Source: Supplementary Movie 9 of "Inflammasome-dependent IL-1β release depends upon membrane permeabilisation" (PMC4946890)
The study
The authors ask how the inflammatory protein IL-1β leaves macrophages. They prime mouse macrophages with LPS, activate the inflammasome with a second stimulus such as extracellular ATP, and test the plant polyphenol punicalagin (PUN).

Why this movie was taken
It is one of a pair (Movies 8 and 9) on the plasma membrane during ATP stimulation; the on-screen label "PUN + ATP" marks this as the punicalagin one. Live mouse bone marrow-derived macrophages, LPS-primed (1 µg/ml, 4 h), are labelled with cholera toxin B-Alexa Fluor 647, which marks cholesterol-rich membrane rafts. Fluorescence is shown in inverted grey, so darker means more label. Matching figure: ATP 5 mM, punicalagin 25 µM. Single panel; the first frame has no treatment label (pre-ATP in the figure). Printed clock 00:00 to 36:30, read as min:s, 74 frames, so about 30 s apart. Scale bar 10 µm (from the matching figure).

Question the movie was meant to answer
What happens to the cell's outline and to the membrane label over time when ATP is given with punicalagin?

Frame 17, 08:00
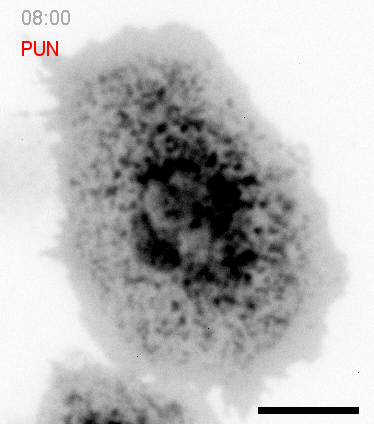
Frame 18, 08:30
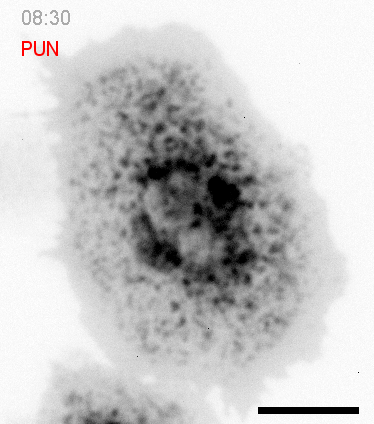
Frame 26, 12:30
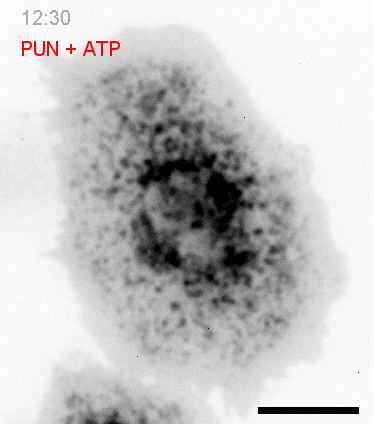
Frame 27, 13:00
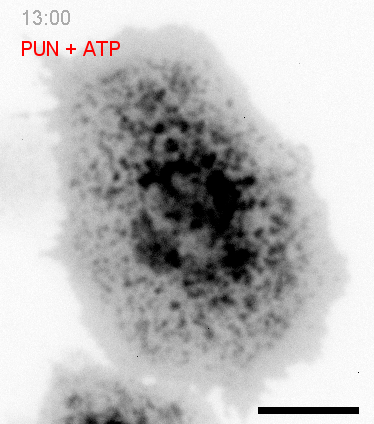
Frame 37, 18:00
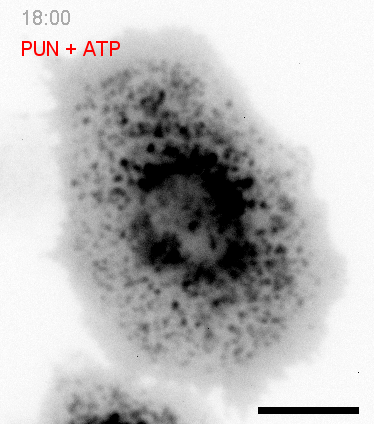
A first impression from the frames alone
Punicalagin quiets internal membrane traffic before ATP, and the arrest lifts for a few minutes. Seen: endosomes and lobes that rearranged constantly before treatment keep nearly the same pattern from about 09:00 to 12:30. They move again from about 13:00 to 16:30, then gradually settle. A companion cell given punicalagin alone also stops, while an untreated one stays active, so the drug is the likely cause. The revival matters: it argues against irreversible internal fixation and suggests a reversible brake on motors, actin or membrane fusion, or an ATP-driven push against that brake. A drug that stills transport could hide or delay cell damage as well as prevent it. Caveat: traffic was already slowing slightly before the drug.

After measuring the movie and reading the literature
Drug stills cell's inner vesicles; ATP briefly restarts them
In both movies in which macrophages were given the plant compound punicalagin, the labelled patches and vesicles inside nearly stopped moving within about two minutes; in the one movie where ATP was then added, both cells in view moved again, weakly, for about three and a half minutes before going still.

Macrophages carry a busy population of internal vesicles, seen here because some cholera toxin B has been taken up. Vesicle identity was not tested with markers. In Movie 9 the texture moves by 57-101 nm per 30 s before punicalagin. Within two minutes of the PUN label it falls to 17-25 and stays there to 12:30. From 13:00 to 16:00 it rises to 37-58, then returns to about 20 by 17:00. The neighbouring cell follows the same course: 2 of 2 cells, one movie.

It is not a display trick. Dimming pre-drug frames and adding noise makes motion look larger, not smaller. Brightness and sharpness do step at 13:00, but motion peaks two minutes later with both flat.

The arrest repeats in Movie 7, the only other punicalagin movie with this label, and lasts to the end without a sustained revival. The vehicle cell in Movie 6 keeps moving at 61-84, so the near-stop is linked to the drug. Three findings limit this. Motion was slowing before the drug. The vehicle cell also slowed partly at 9:00. And it went still after an unlabelled event at 59:30. The Movie 8 cell is still after ballooning, too, so stillness is not specific to punicalagin.

The cause of the revival is untested: no buffer-only addition, P2X7 blocker or washout was filmed. Timing favours ATP. In Movie 8, with ATP alone and the label at the same clock, the main cell's vesicles sweep inward from 12:30 at up to 608 nm per 30 s. Movie 9 is far weaker and hardly directed. But Movie 8's second cell shows only a modest change, of a size it also showed before ATP, so the claim that the drug blunts the response rests on one cell in each condition. The source reports that P2X7 ion fluxes survive punicalagin, which fits an ATP response through a brake that stays on. Dilution or handling is not excluded; one faster frame pair at 13:30 in Movie 7, without ATP, is a caution.

The source already reports the arrest as slower surface rafts (Figure 7b), using brightness in one box, which mixes motion with label loss. Related polyphenols strip cholera toxin B, so probe loss may add to the dimming. What remains is modest: the arrest includes internal membranes, it is not irreversible fixation in these cells, and a brief revival falls between the two time points of Figure 7c. Motors, actin and fusion as targets are untested.

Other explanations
These address different parts and are not exclusive.
1. Drug dilution on ATP addition. For: rim brightness partly recovers at 13:00 (26.4 to 33.5; pre-drug about 57). Against: brightness stays up while motion stops again by 17 min. About 17%.
2. Handling, temperature or focus change. For: sharpness falls at 13:00; Movie 7 has one faster pair at 13:30 without ATP; Movie 6 motion changes at 9:00 and 59:30 without a label. Against: lasts 3.5 min, peaks two minutes after the step with sharpness flat, local after whole-field shift is removed. About 20%.
3. Stillness is optical (dimming, saturation). Against: dim-and-noise control. About 3%.
4. Punicalagin acts on the CTB probe. For: rim signal falls 57%; other polyphenols strip bound CTB. It can explain dimming and surface freezing but not easily stillness of vesicles already inside. About 10% as the cause of the arrest.
5. Injury, energy loss or acidification as the route of the arrest. For: the ballooned Movie 8 cell also goes still. Against: outline kept and the cell still answers. Untested; about 25%.

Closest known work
Nearest opened: PMC4946890 (source): same cells and drug; reports the arrest as plasma-membrane raft stabilisation. Left as new: internal puncta are included in the arrest, and they move again for about 3.5 min after ATP (1 movie, 2 cells).
PMC5102367 (opened, passages): EGCG and procyanidin B2 cut pre-bound FITC-CTB to about 40% of control; it cites that grape extract did not affect toxin transport from surface to ER. Same probe, related compounds, not punicalagin; no vesicle tracking in the passages read.
PMC10202452 (opened, passages): ATP through P2X7 drives Rab11a endosome fusion with the plasmalemma in macrophages. Same stimulus, no punicalagin, no restart from arrest.
PMC8863609, PMC4972911, PMC6893462: search summaries only (P2X7 lysosomal leakage; microtubules in ATP-induced release; punicalagin and autophagy in macrophages).

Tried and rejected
Raw pixel correlation (near 0.98 throughout; not sensitive because of shading and saturation), so band-passed unsaturated texture was used. Dense optical flow returned nothing and is not used. Dimming or noise as the cause of stillness, duplicated frames and the 13:00 brightness step as the sole cause of the revival were rejected. A directed inward sweep in Movie 9 was tested and found only weak (+15 to +25 at 14.5-15.5 min, otherwise near zero, then -8 to -16 outward at 19.5-22.5 min). Movie 5 has no vesicles. The last search, on P2X7-driven contraction, was refused. No tool call was added at this check because the call limit was nearly reached.

